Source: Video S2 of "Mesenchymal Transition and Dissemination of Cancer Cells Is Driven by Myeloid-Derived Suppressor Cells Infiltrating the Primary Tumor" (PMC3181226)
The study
The authors use a mouse model of melanoma and cultured cancer cells to ask whether a type of immune cell found in tumours, the granulocytic myeloid-derived suppressor cell (PMN-MDSC), affects the behaviour of cancer cells.

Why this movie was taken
It is one of three matching time-lapse films of NBT-II bladder carcinoma cells, kept without stimulation, with the growth factor EGF, or with PMN-MDSC. This is the EGF condition (100 ng/ml), used for comparison; no immune cells are added. For this assay, cells were seeded sparsely and left for 4 days to form colonies. The images are greyscale transmitted light (DIC), so no colour or marker is shown; the cells carry a red nuclear label (histone H2B-mCherry) that is not displayed here. Single panel, 264 frames over 22 h (about 5 min apart if evenly spaced). No clock is printed, and the exact time of EGF addition relative to the first frame is not stated. Scale bar 100 µm.

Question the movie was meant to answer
How do the shape, cell-cell contacts, position and movement of NBT-II cells in a colony behave over 22 h with EGF?

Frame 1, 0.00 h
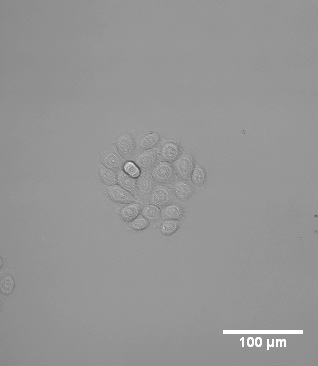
NBT-II cells are rat bladder carcinoma cells that keep much of their epithelial character. When seeded sparsely, the descendants of one or a few cells stay together as an island, held by E-cadherin adherens junctions and desmosomes tied to actin and keratin. In earlier work on this line, EGF acting through its receptor and Ras/MAPK signalling, with Slug induction, dismantled desmosomes and drove spreading and migration, a partial epithelial-mesenchymal transition called scattering. The film asks whether, and how, this colony responds to EGF alone, as a comparison for PMN-MDSC.

The colony is still epithelial and cohesive: about 20 cells form a compact, roughly round island some 130 µm across, most of them rounded to polygonal and meeting along shared borders. Marginal cells extend only a thin, faint lamella onto the bare substrate, and none has left the group. Contact looks looser around a few cells at the lower edge, though DIC cannot report junction proteins. One cell has rounded up into a refractile, elongated body, probably in late mitosis, although a dying cell could look similar. Because the time of EGF addition is not given, this may be a pre-response state or one very early in signalling, not a strict untreated baseline.

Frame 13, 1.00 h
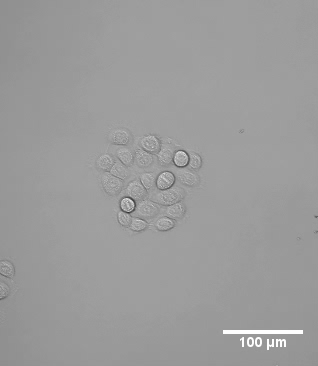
The colony is dividing and shuffling its cells without yet dispersing. The refractile cell was indeed in late mitosis, not dying: within about 10 minutes it became two small, angular daughters, which then flattened back among their neighbours. From about 0.5 h, three more cells rounded up, as expected when mitotic cells loosen substrate adhesion and stiffen their actomyosin cortex. Two now show a bar across the middle, consistent with chromosomes aligned at a metaphase plate. EGF is a mitogen, but cells stimulated in G1 need many hours to reach mitosis, so these were probably already in late S or G2 unless EGF was added well before filming.

Neighbouring cells have also shifted and changed partners, and wider gaps separate some cell bodies, notably around one at the upper margin. This suggests motility and looser contacts, perhaps early EGF signalling, but mitotic rounding also contributes. The island still spans about 130 µm and no cell has left, so scattering has not occurred.

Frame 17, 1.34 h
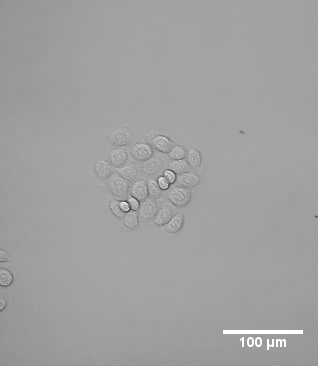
All three rounded cells have completed mitosis, which confirms they were dividing and raises the colony from about 21 to 24 cells. They cleaved one after another between about 1.1 and 1.3 h: first the cell near the upper-right margin, then the lower-left one, then the central one. They had rounded in a different order, the lower-left cell by about 0.6 h, the upper-right by 0.75 h and the central by 0.9 h, so the rounded phase lasted roughly 25 to 40 minutes. The first pair has already flattened between its neighbours, probably by relaxing cortical tension and rebuilding adhesions, while the newest pair is still small and refractile.

The interphase cells keep moving: two at the lower margin change shape and slide past each other, and a cell at the left margin narrows to a point where it meets its neighbour. Contacts are therefore being remodelled, and adhesion to neighbours may be weakening, though this does not show junction loss. The island still spans about 130 µm and no cell has left, so EGF has not yet produced visible scattering.

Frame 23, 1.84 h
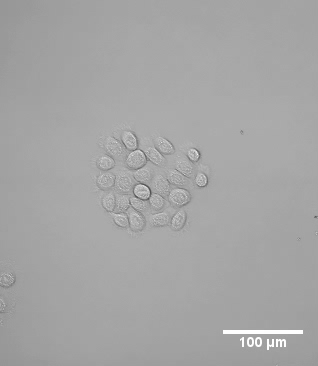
The colony is becoming more motile and starting another round of division while staying together. A cell at the upper margin travelled about 40 µm along the edge in 0.5 h, past its neighbours, more than 1 µm per minute. Such movement requires junctions and substrate adhesions to turn over quickly, probably driven by Rac-dependent protrusion downstream of EGFR, although this film alone cannot attribute it to EGF.

Two cells at the right margin shrank into compact, refractile bodies between about 1.76 and 1.84 h, the lower with a thin lamella on the substrate. They now sit slightly apart from their neighbours, so contacts may be loosening there, but a brief contraction would look the same.

The newest daughters had flattened by about 1.5 h. A central cell then rounded up and now shows a metaphase-like bar; another nearer the upper margin is rounding, probably entering mitosis. The colony still has about 24 cells, spans 135–140 µm, and has not scattered.

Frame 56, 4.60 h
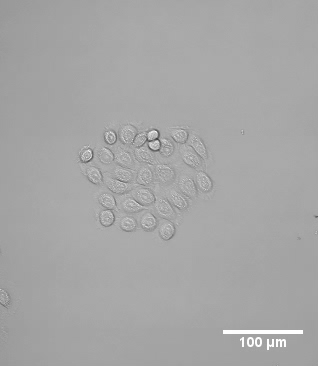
The colony has begun to turn as a unit while its cells multiply. Up to about 2.5 h the cells shuffled with no shared direction; from about 3 h the margin flows clockwise, at roughly 0.7 µm per minute on average between 3 and 4 h. Cell speed has also risen, to about 1 µm per minute from about 0.3 in the first half hour. Coordinated turning needs cells to stay mechanically coupled and align their polarity, so residual junctions probably still transmit force; EGFR-driven protrusion probably supplies the motility.

A run of four divisions at about 2.0, 2.3, 2.6 and 2.75 h, then one at the upper margin at about 4.5 h, raises the count from 24 to 29. The cell bodies now cover roughly 165 by 145 µm, up from about 140 by 130 µm, but area per cell is nearly unchanged, so division accounts for most of the expansion.

Interior cells still met along polygonal borders at about 3.7 h, but many are now ovoid or tapered bodies separated by thin, flat cytoplasm, which may still carry junctions. The compact cells at the right margin had respread by about 2.3 h, and similar ones came and went at both sides, favouring reversible contraction. No cell has clearly left.

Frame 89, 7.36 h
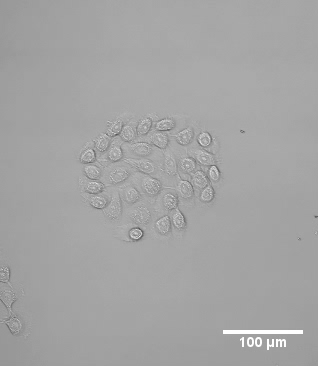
The whole colony now circulates clockwise, so most of its apparent position-swapping is ordered flow. It turns by about 40–60° per hour, some 130° since 4.6 h, with margin cells moving together at about 0.7 µm per minute and rising past 1. Freely expanding epithelial colonies of another line (T84) also rotate like a disc (PMC9943890), so no physical confinement is required; cadherin coupling and aligned polarity are the probable basis here.

Two cells divided, one near the upper left at about 5.35 h and the large rounded one at the lower margin at about 5.9 h, taking the count from 29 to 31. The colony grew faster than that: area per cell rose by about 10%, so packing has started to loosen beyond what division explains. Cell bodies now cover about 177 by 157 µm.

Cohesion is uneven: a wide cell-poor area opened in the lower-left interior by about 5.5 h and was repopulated by 6.0 h. Several cells taper into fine strands toward neighbours, probably stretched contacts or retracting tails, as expected when junctions yield but do not fully release. A compact lower-margin cell trails a thin lamella, probably contracting as it moves.

Cells of a neighbouring group have entered the field, strung together by thin processes. None came from this colony, so scattering is still not evident.

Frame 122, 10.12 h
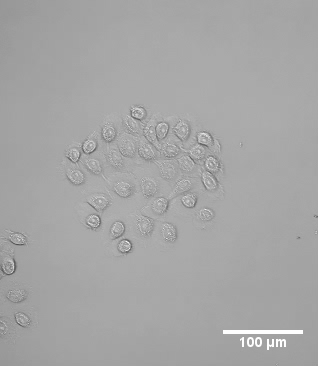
The colony has loosened further while turning faster. Clockwise circulation averaged roughly 55–60° per hour, almost half a turn in this interval, and margin cells now run at about 1.4–1.5 µm per minute. Cell bodies span about 193 by 186 µm, up from 177 by 157 µm, while cell number has risen only from 31 to 32. Area per cell has therefore grown by nearly a fifth, which one division cannot explain. Motility and spreading, probably EGFR-driven, are pulling the cells apart, yet enough coupling remains for them to move in step.

The loosening is uneven. At 9.2 h cells were crowded to the left and sparse in the right interior; now the upper half is dense and the lower half holds widely spaced cells, some without visible contact. A clockwise flow would carry a crowded sector from left to top in about this time, so the shift is probably part transport and part respreading, though thin lamellae may still touch.

A large central cell rounded near 7.9 h and cleaved at about 8.1 h, its small angular daughters settling among their neighbours. The neighbouring group, earlier linked by strands, now appears as mostly separate cells, closer to scattering than this colony.

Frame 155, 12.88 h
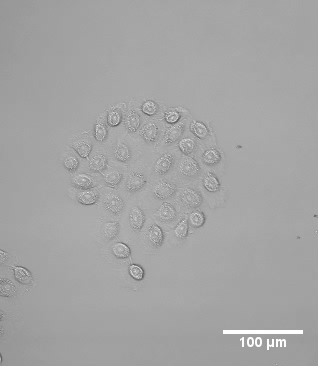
Collective rotation is now at its peak, and the first clear excursion beyond the colony's edge appears. Cells circulate clockwise at about 65° per hour, about half a turn since 10.1 h, with margin speeds near 1.4 µm per minute and close to 90% of the movement along the circumference. Inner and outer cells turn at similar angular rates, like a loose disc. That is strong mechanical or polarity coupling for cells whose bodies rarely touch, so thin lamellae and fine tethers probably carry it, though DIC cannot show junctions.

Expansion has slowed: apart from the excursion, bodies still span about 196 by 185 µm, the count stays near 32, and no mitosis is clear. The dense upper and sparse lower halves seen at 10.1 h have evened out.

After about 12.4 h, two cells at the lower margin moved out in single file, joined by a thin strand, the front one reaching roughly 40 µm past the main edge. This fits protrusive migration with contact partly retained, probably EGFR-driven. Fast marginal cells may be drawn outward when their tether to the rotating group yields, but that is a guess. Earlier excursions by the neighbouring group, which nearly left the field and returned, show that such movement can reverse, so this is not yet detachment.

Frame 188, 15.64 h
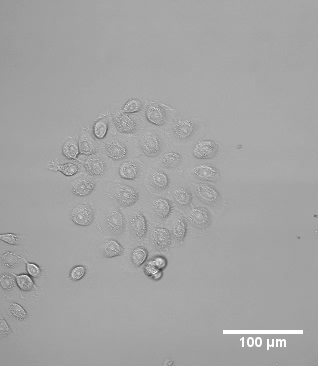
Single cells now detach from the lower margin, with different fates, while the main group keeps turning clockwise at about 50–55° per hour. The leading cell of the tethered pair broke free at about 13.0 h, curved back and rejoined the lower-left margin by 13.6 h. A second was drawn out on a lengthening strand, let go near 13.9 h and crossed to the neighbouring group by about 14.3 h. A third left at about 14.0 h and rounded. Meanwhile a ruffled cell entered the field from below, migrated up past it and reached this colony, so cells also immigrate. Adhesion therefore seems weak enough to break and quick to re-form, probably because EGFR-driven protrusion competes with residual cadherin contacts.

The rounded third cell was back beside the lower edge by 14.6 h and cleaved there at about 15.3 h. Its two daughters and an adjoining cell now sit heaped as a refractile cluster, which looks like ordinary mitosis with cells piled together.

A fourth cell slipped from the lower margin at about 15.2 h and now lies about 50 µm out. About 29 cells, apart from this cluster, remain in the main group, still nearly 200 by 200 µm. A left-margin cell extends a ruffled protrusion outward, as expected from Rac-driven actin assembly.

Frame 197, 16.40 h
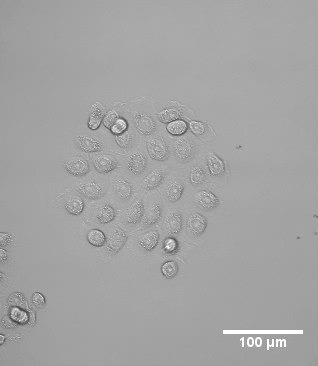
Detachment from this colony can again be reversed. The cell that lay alone about 50 µm out first moved further away, then curved around the lower margin and by 16.4 h lies just outside the group, with thin lamellae between them. It covered about 150 µm in 45 minutes, over 3 µm per minute, and ran against the clockwise circulation of the colony, which is slowing but still near 40° per hour. It seems fully motile but not committed to leaving; its neighbours may re-capture it through residual cadherin contacts, though a random turn would look the same.

The refractile cluster at the lower edge has become one compact, bright body of about 20 µm. It held the two daughters of the 15.3 h division plus a neighbour, and a flat cell spread out from its side by about 16.3 h. The bright remainder is therefore probably the daughters stacked on one another, out of the focal plane; nothing has fragmented, so death is the weaker reading.

Two cells near the upper edge rounded at about 16.1 h; one is now two-lobed and cleaving, so both are probably mitotic. In the neighbouring group a cell rounded by 15.9 h is also two-lobed. The left-margin protrusion led to no departure, and the main group remains near 200 µm across with about 30 cells.

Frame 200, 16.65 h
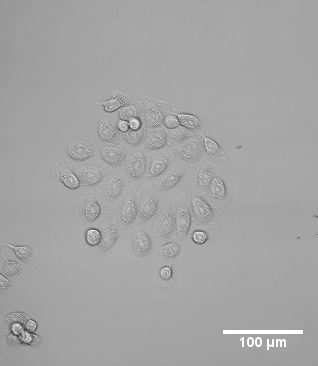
Mitosis accounts for most of this interval's change. The two rounded cells near the upper edge both cleaved by about 16.48 h. One pair is still round and refractile, while the other has separated, with one daughter already flat. The neighbouring group's two-lobed cell also completed cleavage.

The bright lower-edge body has separated into two smooth cells, the stacked daughters of the division at about 15.3 h. One is flattening near the margin and the other has moved outward, now lying alone beyond it. Separation after division may thus help produce such outliers, since rounding loosens contacts that each daughter must rebuild.

The previous wanderer hugged the colony edge, covering about 65 µm in 15 minutes (roughly 4 µm per minute), and now sits beside the lower-right margin. This supports fast motility with possible recapture, though junctions cannot be seen. A lower-left cell has rounded, perhaps entering mitosis. With about 35 cells, including these two, the colony still spans roughly 200 µm and has not scattered.

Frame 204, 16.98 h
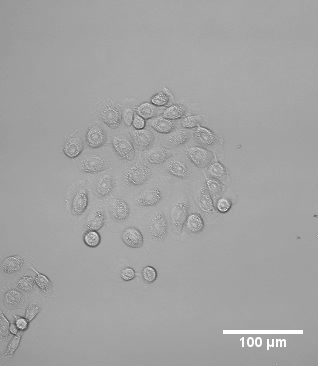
The colony still turns clockwise, but more slowly and less evenly than at its peak. Cells on the left margin move upward, those along the top move right, those on the right move down and the lower ones move left, commonly by 20–40 µm in 20 minutes, while the average margin flow is about 0.7 µm per minute, half the rate of 10–13 h. A ruffled cell at the upper margin is faster (about 60 µm). Right-margin cells follow in file, trailing fine strands to the cells behind, so tethers probably still help align them. Division may be part of the slowing, because rounded cells lose traction and drop out of the flow, though nothing here tests that.

The former wanderer runs the opposite way, about 50 µm along the right margin, re-rounding after a brief flattening. The lower-left rounded cell stays put, as expected for mitosis, but has not cleaved.

The flattened daughter of the lower-edge division re-rounded and moved out to rejoin its sister, and the two now travel together, linked by a thin strand. It could be a persistent midbody bridge, but a newly formed tether is as likely because they had been well apart. Scattering remains limited to such excursions.

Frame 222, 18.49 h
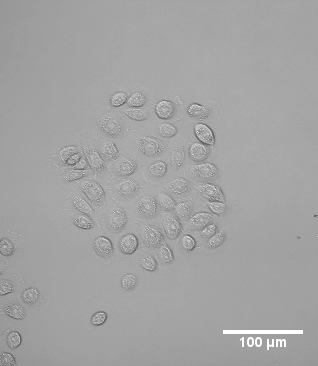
The colony is now growing mainly by a wave of divisions while its rotation fades. At least seven cells cleaved: the lower-left rounded cell at about 17.06 h, one at the lower margin at 17.3 h, one in the right interior by 17.7 h, two at the upper left at about 17.8 h, then one at the left margin and one centre-right cell at about 18.3 h. The main group rose from about 33 to 41 cells, while its area grew only about 12% (now roughly 210 by 225 µm), so packing has tightened slightly. EGF's mitogenic action may contribute.

Clockwise flow continues, weakening from about 0.7 to 0.5 µm per minute at the margin, and is less coherent than before. The ruffled upper cell ran ahead to the upper-right corner, stood nearly alone at 17.7 h, and was probably back among neighbours by 18.2 h.

The two sisters below the colony parted: one returned to the lower margin near 17.3 h, while the other moved on and has stayed isolated since, at times some 90 µm out, without a visible strand. Conversely, an elongated cell from the neighbouring group probably joined the lower-left margin between 17.7 and 18.2 h. Leaving and joining thus coexist, and wholesale scattering is still absent.

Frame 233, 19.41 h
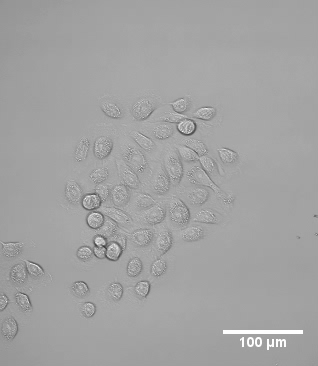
Two programmes run together: a fading collective rotation and a clustered wave of mitosis. Cells at the upper margin still travel clockwise, one covering about 100 µm (nearly 2 µm per minute), while right-margin cells move down and inward and a lower one moves left. Averaged around the margin, however, the flow has dropped from about 0.5 to 0.3 µm per minute, with many cells no longer moving along the circumference. Weak cadherin coupling probably still aligns some neighbours.

Mitotic cells drop out of the flow. A top cell drifted right, then stalled as it rounded by about 19.1 h, while a neighbour overtook it; it and a left-margin cell now show metaphase-like bars. One upper-right cell cleaved at about 18.7 h and the rounded one beside it by 19.2 h, its daughters already angular, and a lower-left cell has just cleaved beside another rounded one. Such stationary cells may break up the circulation, though cause is not shown.

The isolated cell below returned about 50 µm toward the colony by 18.8 h, and a lower-right cell's brief excursion also reversed. Four cells now sit below the margin, two joined by a strand, so dispersal remains partial and reversible.

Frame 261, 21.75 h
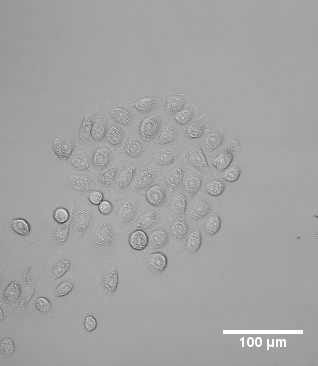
Division continues, but several cells now leave the colony for good within the field. Between about 19.7 and 20.5 h a stream of cells moved out from the lower-left margin, some joined by strands; at least three or four of them merged with the neighbouring group, and another wandered to the field's lower edge before turning toward that group. This is the largest departure so far. Loosened contacts after the local cluster of mitoses, together with EGFR-driven motility, may explain it, but both are inferred.

At least eight cells cleaved: four at the left, lower-left and upper margins between 19.5 and 19.7 h, then upper-margin cells at about 20.0 and 20.6 h, a lower-margin cell at 20.75 h and an interior cell just now. The lower-margin cell's two daughters moved outside together; one now lies about 110 µm below the main group. A lower cell has also rounded in place where a large flat cell lay at 21.3 h.

Peripheral cells crowded into elongated stacks at the left and right margins around 20.6–21.3 h, then spread again. Only weak clockwise flow remains, about 0.4 µm per minute.

The main group holds about 43 cells across 235 by 220 µm, roughly double the starting number over three times the area. Despite the divisions its count has hardly risen, because emigrants offset them. Most cells stay, so this is partial dispersal and looser packing, not full EMT.

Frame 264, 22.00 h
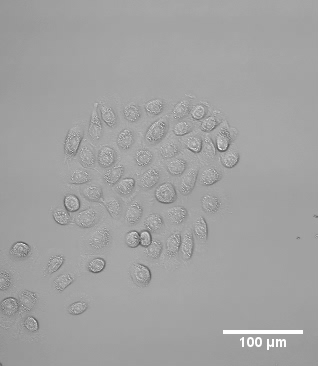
The colony ends the film still dividing and weakly circulating, as a loose group with stragglers around it. The rounded lower cell held its place until about 21.92 h, when its outline squared off, and within 5 minutes it had split into two refractile daughters. The earlier interior pair had already flattened by 21.83 h, yet the sisters stay joined by a fine strand, probably a midbody bridge or stretched contact. The rounded left-margin cell moved inward without visibly cleaving.

Partial clockwise flow persists: left-margin cells move upward, upper cells move right and lower ones left, mostly by 10–25 µm. Several right-margin cells instead move upward, meeting the flow in a crowded upper-right corner, so coupling is probably weak and local. The outlier below travelled about 25 µm back toward the colony's level, while a lower-margin cell edged outward by a similar distance.

After 22 h with EGF, cells proliferate, move and pack loosely, and a minority leaves. The matching unstimulated colony still meets along polygonal borders at this time and moves at less than half the speed, which supports a role for EGF, though each condition is represented by one colony.

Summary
NBT-II cells balance adhesion to neighbours against substrate-based motility, and here that balance produces a rotating colony. EGF probably shifts it through EGFR-driven protrusion and junction turnover. At 0 h about 20 ovoid to polygonal cells formed a cohesive island roughly 130 µm across. A burst of divisions raised the count to 29 by 4.6 h, while cell speed climbed from about 0.3 to 1 µm per minute. From about 3 h the colony began to turn clockwise as a loose disc. Rotation peaked at about 65° per hour between 10 and 13 h and then slowed, completing roughly two turns by 17 h. Between 4.6 and about 16 h the colony spread with few added cells, so packing truly loosened. From 13 h single cells left the lower margin; some returned and some joined a neighbouring group. A second wave of divisions, from about 15.3 h, accompanied the fading of rotation. Around 20 h several cells left together for the neighbouring group. At 22 h the main group was still dividing and grouped, about double its starting number over roughly three times the area.

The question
With EGF, the cells stay mostly ovoid, with transient elongation, ruffles and tethers. Close shared borders (0 h) give way to spaced cell bodies (15.64 and 22 h), though thin lamellae may still touch. Cells move at about 1–1.5 µm per minute for most of the film, mainly circulating together within the group. A minority leaves (13–15.6 h and about 20 h), and some excursions reverse. This is loosening with partial dispersal, not wholesale scattering. In the matching unstimulated film, cells move at only 0.3–0.6 µm per minute, keep polygonal shared borders and show no sustained rotation, although that colony also grows and divides. The contrast supports faster movement and looser contacts with EGF, but one colony per condition, different starting sizes and an unknown time of EGF addition limit attribution. Contacts are answered only partly, because DIC cannot show junctions.

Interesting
1. Persistent collective rotation (about 3–19 h, strongest at 10–13 h) although cell bodies are spaced apart. Freely expanding T84 epithelial colonies also rotate (PMC9943890). Residual cadherin contacts or lamellar tethers may align polarity. I am confident of the flow, less of its cause; the PMN-MDSC film also shows a shorter clockwise turn at about 8–11 h, so it may not be specific to EGF. Track H2B-mCherry nuclei in many colonies per condition, and repeat with E-cadherin blocked or depleted.

2. Division comes in two bursts, before about 3 h and from about 15.3 h, with few between. The gap is roughly one cell cycle, so related cells may share timing, or EGF may have released cells from G1 together. Rotation fades as the second burst builds, perhaps because rounded cells lose traction. The pattern is clear, the cause uncertain. FUCCI reporters and lineage tracking, and rotation measured with division blocked, would separate these.

3. Several outliers were newly divided cells (sisters of the divisions at about 15.3 and 20.75 h), and a cell that left before mitosis came back and divided. Contacts loosened by mitosis may offer a brief chance to leave, with later recapture by neighbours. Confidence is moderate for the events and low for the cause, since interphase cells also left. Compare departure rates of newly divided and interphase cells across many colonies, using labelled E-cadherin.

